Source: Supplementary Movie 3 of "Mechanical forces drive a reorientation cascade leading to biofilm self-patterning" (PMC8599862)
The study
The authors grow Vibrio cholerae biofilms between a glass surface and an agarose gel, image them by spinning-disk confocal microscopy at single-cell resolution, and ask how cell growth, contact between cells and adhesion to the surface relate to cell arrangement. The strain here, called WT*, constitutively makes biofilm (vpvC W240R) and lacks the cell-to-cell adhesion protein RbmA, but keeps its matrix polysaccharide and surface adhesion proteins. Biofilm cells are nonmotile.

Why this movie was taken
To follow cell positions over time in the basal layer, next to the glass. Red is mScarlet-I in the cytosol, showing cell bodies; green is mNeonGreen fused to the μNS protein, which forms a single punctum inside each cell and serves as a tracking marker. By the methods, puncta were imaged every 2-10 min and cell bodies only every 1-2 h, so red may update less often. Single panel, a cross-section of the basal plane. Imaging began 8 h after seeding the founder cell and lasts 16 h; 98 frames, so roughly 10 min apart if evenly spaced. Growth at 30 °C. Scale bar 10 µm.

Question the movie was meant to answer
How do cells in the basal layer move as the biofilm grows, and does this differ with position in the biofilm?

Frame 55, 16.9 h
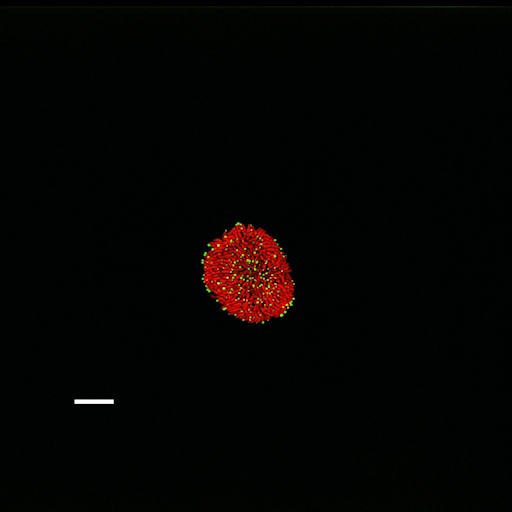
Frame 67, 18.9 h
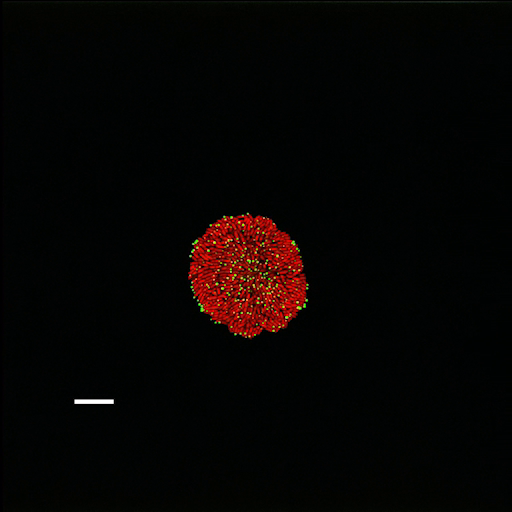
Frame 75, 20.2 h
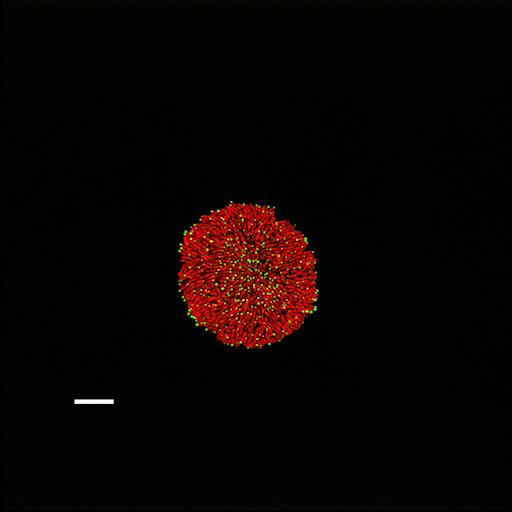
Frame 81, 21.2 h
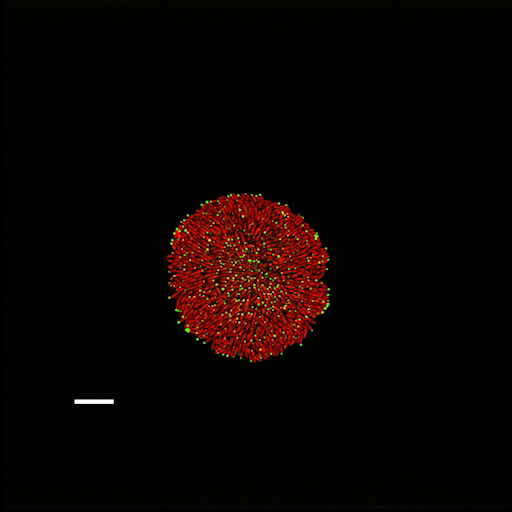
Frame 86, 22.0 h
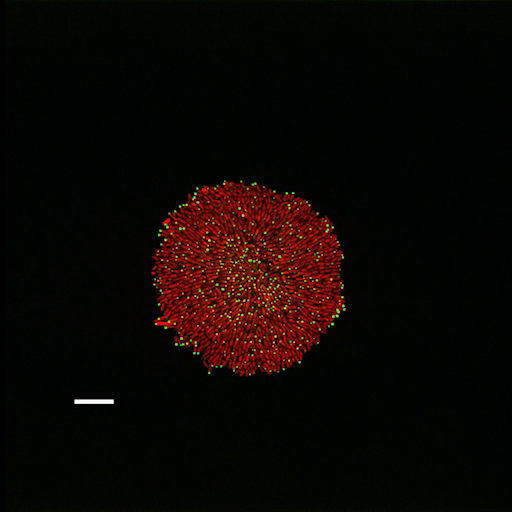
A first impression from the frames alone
The static zone may keep a roughly constant fraction of the biofilm radius rather than leave a ring of constant width. Seen (values from my notes): static radius over biofilm radius is about 8-9/12-15 µm at 17-19 h, 12/20 at 21 h and 15/24 at 22 h, so the ratio stays near 0.6. At 13-15 h it was lower, about 4 µm in 9. My summary stressed a ring 4-9 µm wide. However, a constant width at constant growth rate would give constant rim speed, whereas footprint area kept rising 20-25% per hour to about 23 h. Inference: the boundary scales with size, which reconciles a still core with near-exponential spread. It suggests a mechanical balance (push against adhesion and gel) that scales with the biofilm, rather than a fixed nutrient penetration depth. Caveat: the cutoff was a small displacement over unequal intervals, so the last value (20-25 of 31 µm) is probably inflated.

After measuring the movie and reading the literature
Moving rim widens as cholera biofilm grows
In the two cholera biofilms measured, the moving outer ring became wider as the biofilm spread on glass while the motionless centre kept very roughly 50-70% of the radius, whereas the paper's own equations, when re-solved, give a ring of nearly fixed width.

What could not be tested comes first. Nothing here measures pressure, gel load, height, adhesin or nutrients, and no biofilm exceeds 34 µm radius. The mechanism is therefore open.

The first reader proposed that the still core of the basal layer keeps a constant fraction of the radius. I tested this without a displacement cutoff: puncta were linked between frames, drift removed, three irregular time steps omitted, and each window fitted with a still disc inside a growing ring.

In 2 of 2 experimental biofilms the moving ring widened with size. In Movie 3, between radii of 9 and 33 µm, it went from 4.4 to 9.6 µm and the core's share of the radius from 0.51 to 0.71. Width grew as radius to the power 0.64±0.05, or 0.42±0.06 when the outermost puncta define the edge. Controls with the same scatter returned 0.02 for constant width and 1.02 for a constant fraction, so neither pure law fits the full range. Profiles align better against r/R than against edge distance (0.058 against 0.157), but late on a square-root law does as well. In the last three windows the puncta-edge width is flat, so a constant late width is quite possible.

In Movie 1 the ring went unevenly from 3.9 to 7.8 µm with a mean core share of 0.62±0.05; warped-image controls of 4, 6 and 8 µm were recovered within 0.3 µm. That biofilm also slowed, from 1.3 to about 0.45 µm of rim advance per frame, and slower growth alone could widen its ring.

The paper describes the expanding zero-velocity core, plots velocities in Fig. 2d and shows a kymograph in Supplementary Fig. 11, but the passages I read give no scaling of core or rim. Supplementary Fig. 8, which also shows velocities, was not viewed. Re-solving the paper's equations gives a rim of about 8 µm that stays flat once a core forms, and the best fits of a parameter scan do not widen, though one misses by only 1.15 µm rms. The simulation movie has a constant late rim. E. coli colonies have a constant-width periphery, in one case after an early increase.

My reading, an inference, is that the same push-against-friction balance applies with a length scale that changes during growth. "Scales with size" is a fair rough description; "constant fraction" is too strong, and mechanics over nutrients is not shown. The key earlier V. cholerae paper could not be read. Larger biofilms, and varied gel stiffness and adhesin level, would decide it.

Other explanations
1. Constant-width ring (paper's model; E. coli buckling width). Against: over the whole range edge-distance collapse is 2-3 times worse and controls exclude it. For: the flat last three windows with the puncta edge, equal rim speed of about 0.055 µm/min at 17 and 19 h in Fig. 2d, late constant rim in the simulation. Under 5% for the full range; about 40% as the late limit.
2. Slow approach to constant width through slow verticalization, with constant parameters. Predicts a core of only 0.06-0.17 R at R 10-12 µm for beta 1, against 0.5 measured; about 15%.
3. Exact self-similarity (reader's reading). For: r0/R 0.60-0.61 at R 15-20 µm. Against: a below 1 in 4 of 4 definitions and r0/R reaching 0.71. About 10%.
4. Falling growth rate widening the ring at fixed friction. Fits Movie 1 in direction, not the steady area growth of Movie 3. About 20% as the shared cause.
5. Artefact of cutoff, timing, drift, outline or edge definition. Threshold-free fits, controls, sectors and alternate edges keep the sign but move the exponent between 0.39 and 0.64. About 10%.
6. Fixed nutrient depth. Predicts fixed W, not seen; a depth that changes with size is untested.

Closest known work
Nearest paper opened: PMC8599862 (source). Same: still, expanding core, and curves that contain the trend. Left as new: the measured width-size relation in two biofilms and its mismatch with the paper's constant-parameter model.
PMC12106844 (opened, passages): E. coli colonies; verticalization sets a constant-width peripheral monolayer and linear expansion. Same force logic, opposite width behaviour; larger colonies on agar, with no gel laid over them.
PMC6411370 (opened, passages): E. coli on hard agar; buckling width from friction and surface tension, constant after an initial fast increase. That early increase is the nearest precedent for a widening rim.
PMC6426328 (Beroz et al.): tried, not in the open collection, not read; it is a likely place for a V. cholerae front result. Title searches for later confined-biofilm papers did not find them, so an earlier or later report cannot be excluded.

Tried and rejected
Binned-percentage and absolute cutoffs were unstable in small windows. The flow-line centre differed from the centroid by up to 3.4 µm; a fixed centre gave similar exponents, but the flow-line centre itself was not used for fits. One script stopped after its first block and was rewritten. Windows before frame 29 were not used for exponents: few puncta, and r0/R there was 0.55 then 0.42. Integer-pixel velocimetry of Movie 1 was replaced by a subpixel version with warped-image controls; those controls do not include cell division or turning. In Movie 2 the exponent over all sampled frames is 0.9, against the constant-rim reading, but the early frames have few vertical cells and the first value is noise; the last five samples give -0.04. The Movie 2 rim is measured from cell orientation, not velocity, so it is only an indirect comparison.

